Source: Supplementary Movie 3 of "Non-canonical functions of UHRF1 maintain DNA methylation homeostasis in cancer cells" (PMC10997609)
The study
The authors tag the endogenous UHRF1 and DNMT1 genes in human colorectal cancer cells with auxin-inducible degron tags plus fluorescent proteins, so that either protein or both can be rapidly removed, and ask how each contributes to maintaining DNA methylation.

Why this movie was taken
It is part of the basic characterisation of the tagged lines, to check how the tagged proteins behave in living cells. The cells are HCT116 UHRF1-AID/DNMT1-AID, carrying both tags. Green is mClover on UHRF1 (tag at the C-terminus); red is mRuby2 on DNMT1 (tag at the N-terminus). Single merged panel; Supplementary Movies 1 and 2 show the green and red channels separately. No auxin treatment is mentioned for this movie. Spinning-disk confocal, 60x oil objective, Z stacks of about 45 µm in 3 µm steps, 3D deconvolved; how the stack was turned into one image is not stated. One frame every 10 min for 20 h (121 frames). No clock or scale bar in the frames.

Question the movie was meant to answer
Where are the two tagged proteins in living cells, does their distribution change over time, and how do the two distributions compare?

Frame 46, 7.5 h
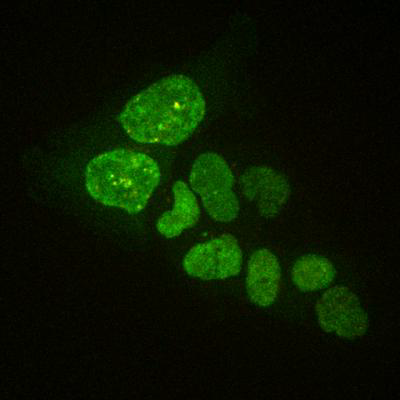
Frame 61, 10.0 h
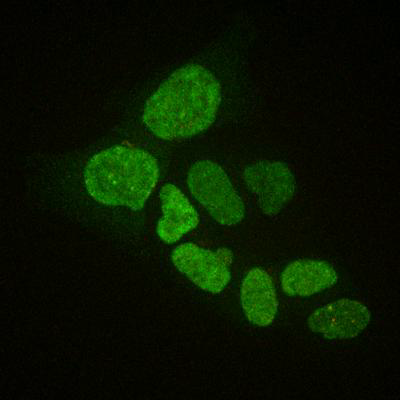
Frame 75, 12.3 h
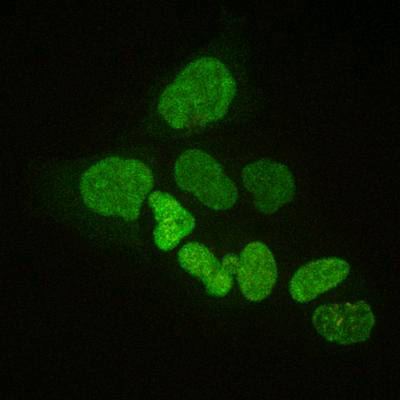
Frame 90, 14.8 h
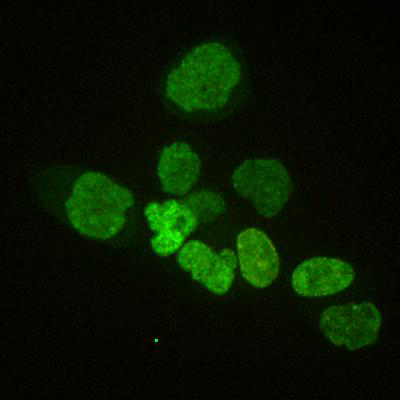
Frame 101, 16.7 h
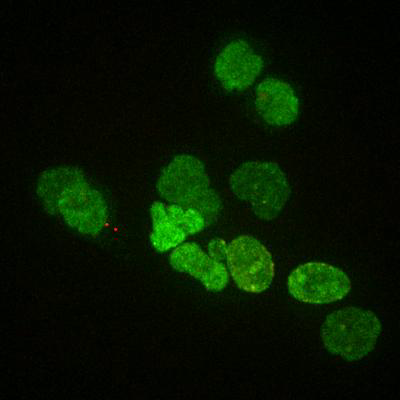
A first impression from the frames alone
DNMT1 switches from smooth to finely speckled within about half an hour, 4-5 h after division, with little matching UHRF1 pattern. Seen: DNMT1 re-enters both daughters smoothly, then becomes speckled at 10.3-10.5 h in one and at 11.3-11.5 h in its sister. The speckles last over three hours, while UHRF1 shows only faint mottling. Known: DNMT1 is usually described as diffuse in G1 and tethered to replication sites in S, with UHRF1-dependent ubiquitin marks helping recruit it. Inference: this could be early S, or a late-G1 loading step that depends less on local UHRF1 enrichment. The sharp onset suggests a switch rather than gradual accumulation.

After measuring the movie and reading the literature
DNMT1 speckles switch on quickly, UHRF1 matches them
About four to five hours after one cell divided, the DNA-methylation enzyme DNMT1 turned from an even haze into fine speckles within about 10-20 minutes in each of its two daughters, and its partner UHRF1 matched that pattern at once in one daughter and 20-30 minutes later in the other, which looks like ordinary entry into DNA replication although no replication marker was filmed.

No replication marker was filmed, so the test that would settle this, PCNA or EdU in the same cells, cannot be run. DNMT1 is expected to leave its diffuse pool in S phase and gather at replication sites. The first reader saw such a change in two daughters, thought UHRF1 hardly took part, and raised a late-G1 loading step. The change stands; the lack of UHRF1 does not.

The switch is real in both daughters. Anaphase is frame 40. The lower daughter is smooth at frame 62 and speckled at 63; the upper follows at 69, 3.8 and 4.8 h after anaphase. Fine contrast rises by half within roughly 10-20 min. It is not noise: the pattern's frame-to-frame correlation more than doubles, to 0.50-0.55, while the brighter smooth mother stays at 0.22. Neighbouring sisters switching an hour apart rule out focus or display changes. Two more nuclei make the change, so 4 of 4 measurable nuclei do, but sharpness is not general: in nucleus D the rise takes over an hour and a step is rejected. One dim later daughter switches by eye; its sister had not by the end.

UHRF1 does match. In the lower daughter the fine correlation climbs from 0.16 to 0.52 within one frame of onset and peaks at 0.66, like nuclei with large shared foci (0.57-0.64). In the upper it stays near 0.15 for two frames, then rises to 0.4-0.5. The two dim nuclei reach about 0.4 after some two hours, with noise a likely part of the delay. The UHRF1 ripple is shallow (5-13% against 50-65% for DNMT1), so by eye it passes for mottling. Red-to-green leakage does not explain it, since green enrichment changes while DNMT1 amplitude does not.

The best reading is ordinary early S phase. One nucleus can be followed from speckles to large foci that vanish, the familiar order, though it takes about 18 h, which is slow and leaves room for loading before S. The upper daughter's 20-30 min delay is the one unusual feature; its sister contradicts it.

The paper says the proteins form colocalizing foci in S phase and shows fixed-cell correlations near 0.55, without onset or timing. Diffuse DNMT1 in G1 and fork-bound DNMT1 in S are established, and early-S loading through UHRF1-modified PAF15 is described. What remains is timing detail from one division. Older live DNMT1 papers could not be opened.

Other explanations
1) Late-G1 DNMT1 loading before replication: not excluded without a marker, and C's 18 h interval would suit it; but the speckled state runs on without a break into S-type patterns. About 9%.
2) Loading with little local UHRF1: the lower daughter correlates within 0-10 min, the upper within 20-30 min. For it: the upper's noise-corrected correlation is only 0.33 at frames 69-70, then 0.67 and 0.85, resting on 2-3 frames when UHRF1's own frame-to-frame correlation is also low (0.32). D gives 0.47 then 1.05; C gives 1.18, then 0.71, then 1.12, too noisy to use. Local enrichment does not measure UHRF1 ubiquitin activity. UHRF1 degradation would be the test; no movie with auxin exists here. About 4%.
3) Noise, focus drift, compression: against, by the persistence test, the brighter smooth mother nucleus and sister asynchrony. About 1%.
4) Bleed-through making the UHRF1 match: in the upper daughter DNMT1 speckle amplitude is the same at frames 69-70 and 71-73 (0.59-0.66) while green enrichment goes 0.02 to 0.06-0.08, against red-to-green leakage. Green-to-red leakage could add a little of the baseline correlation (0.05-0.22 in smooth nuclei), not a step in DNMT1.
5) Damage or light-stress foci: would be expected in all cells together; onset is staggered. About 1%.

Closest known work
Nearest opened: PMC12873607 (passages read), single-molecule tracking of Halo-DNMT1; states DNMT1 is nucleoplasmic in G1 and at forks in S (citing earlier work) and measures a larger bound fraction at mid-S than at G1/S or G2. Same: diffuse-to-bound change. Differs: synchronised populations, no UHRF1, no onset in single lineages.
PMC7060239 (passages read): early-S recruitment of DNMT1 by UHRF1-ubiquitylated PAF15, late-S by ubiquitylated H3; Xenopus extract and mouse ES cells, no live two-colour imaging.
PMC3447815 (passages read): live PCNA chromobody staging of early, mid, late S; different protein.
PMC5828336 (passages read): USP7 at replication foci; no timing.
PMC4575159 (abstract opening only).
Classical live DNMT1 papers tried under PMC3643600, PMC1299190 and PMC1934996 were not available, so they are leads only.
What is left as new: only the timing in two sisters of one division and the per-frame UHRF1 correlation, which is detail on a known change.

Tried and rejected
A broader band-pass (1/4 px) gave a similar DNMT1 step but mixed nucleolar and thickness structure into the colour correlation; replaced by a masked 0.9/3.5 px band. Mean nuclear red as evidence of DNMT1 accumulation was set aside because the projection method is unknown. Lower-daughter masks split at the bleb around frames 71-80; pieces were merged. Daughters of later divisions (4-5 red counts) gave unusable contrast and correlations near null and are used only by eye. Noise-corrected correlations exceed 1 in places, so they are only a guide. The idea that the switch is sharp in every nucleus was tested and failed in D.

